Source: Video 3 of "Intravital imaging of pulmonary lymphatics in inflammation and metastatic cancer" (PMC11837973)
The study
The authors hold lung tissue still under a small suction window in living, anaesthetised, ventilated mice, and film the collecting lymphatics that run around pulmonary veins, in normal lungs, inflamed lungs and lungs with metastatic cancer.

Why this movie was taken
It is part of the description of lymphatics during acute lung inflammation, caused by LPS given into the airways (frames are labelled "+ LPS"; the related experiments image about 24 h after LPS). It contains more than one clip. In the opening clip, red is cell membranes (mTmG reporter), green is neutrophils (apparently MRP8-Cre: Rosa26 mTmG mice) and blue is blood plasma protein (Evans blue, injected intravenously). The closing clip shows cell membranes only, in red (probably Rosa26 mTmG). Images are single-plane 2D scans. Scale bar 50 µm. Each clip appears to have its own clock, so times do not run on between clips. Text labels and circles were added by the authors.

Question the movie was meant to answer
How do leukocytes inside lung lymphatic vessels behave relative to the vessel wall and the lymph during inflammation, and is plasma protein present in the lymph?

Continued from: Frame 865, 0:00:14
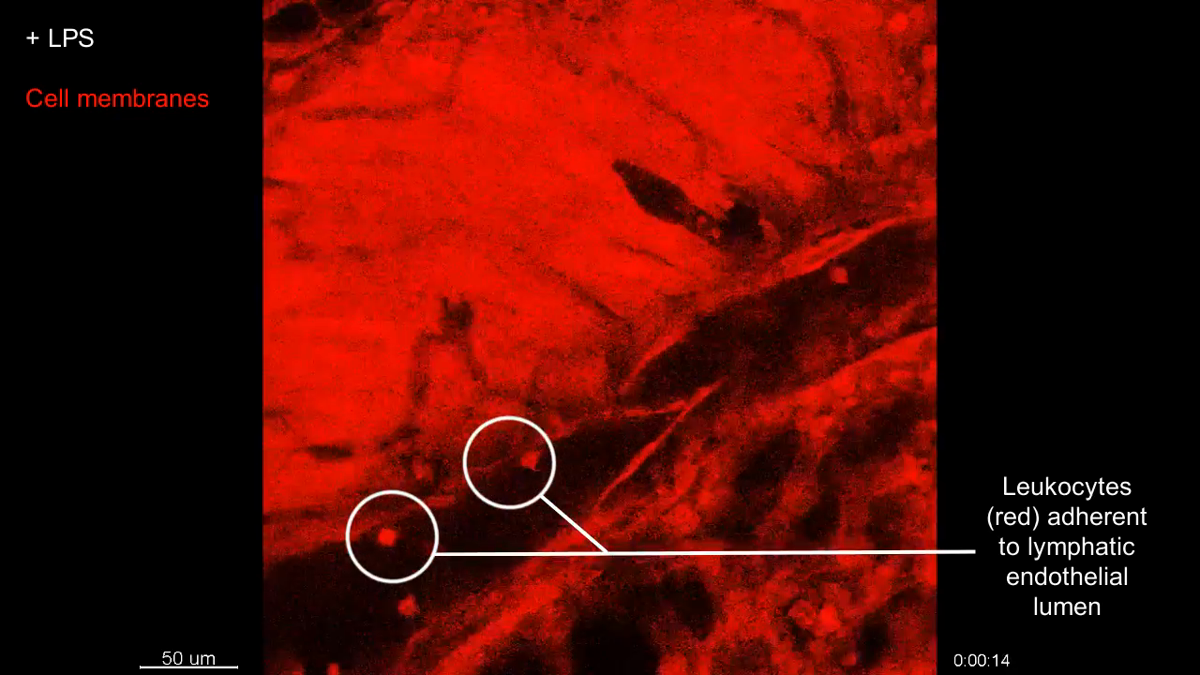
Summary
Collecting lymphatics beside pulmonary veins carry fluid, protein and leukocytes through one-way valves. In these LPS-inflamed lungs lymph surged to and fro with a cycle of about 0.6 s, and leukocytes were carried, ratcheted along the wall or held fast. In the first vessel (0:09:11-0:09:21), lymph contained faint plasma protein and swept a neutrophil in at about 300 µm/s. At the wall it gained 45 µm in 4.3 s by forward steps and smaller slips, while a free cell passed it toward the leaflet tips; it then lifted off and was swept back about 35 µm. In the second (0:02:36-0:03:11), leukocytes, at least some Csf1r-positive, drifted at a net 14-20 µm/s beneath swings of up to 200 µm/s or more, and crossed the leaflet's position, apparently in both directions. In the third (0:00:00-0:00:14), two leukocytes stayed on the endothelium while a tailed cell crept past them and free cells jumped through the valve. Its leaflets parted and closed in step with the vein's slide, at about 104 cycles a minute, which fits ventilation rather than heartbeat.

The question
Partly. Plasma protein is present in lymph: faint Evans blue fills the lumen from 0:09:11 to 0:09:21, but without an uninflamed comparison the movie cannot show that LPS raised it. Firm adhesion is clear: the marked pair persist in every scan over about 14 s while neighbours touch and pass them. Free transport with lymph, including net passage beyond valves, is well supported. Rolling is plausible: cells near the wall (the neutrophil at 0:09:15-0:09:20, the Csf1r-positive cell at 0:02:53-0:02:58) move less than free cells in the same lymph. Slower flow at the wall could also explain this, rotation is unresolved, and no adhesion molecule is labelled.

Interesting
1. Ventilation rocks lymph and works the valve. In the third clip leaflets part on the vein's outward stroke and cells jump forward; near 0:00:14 a downstream cell slips back about 15 µm on the recoil. In the study's companion movies, similar tissue motion stops in a control lung when the ventilator is off, yet in an LPS lung a leukocyte still drifts forward during a pause. High confidence for the rhythm, moderate for its role in net flow. Record airway pressure and ECG with fast imaging of a lymph tracer, pausing the ventilator.

2. Valves may leak under inflammation. Near 0:03:06-0:03:08 Csf1r-positive cells appear on alternate sides of a leaflet. Low to moderate confidence, because two cells and out-of-plane paths are possible. Image the valve in fast 3D with a tracer, with and without LPS.

3. A tailed leukocyte may roll or be tethered. From 0:00:01 to about 0:00:04 it advances some 125 µm along the vein-side wall at roughly 35 µm/s, pausing beside each arrested cell. Moderate confidence in the path, low in the mechanism. Label endothelium and leukocytes separately and test integrin or selectin-ligand blockade.

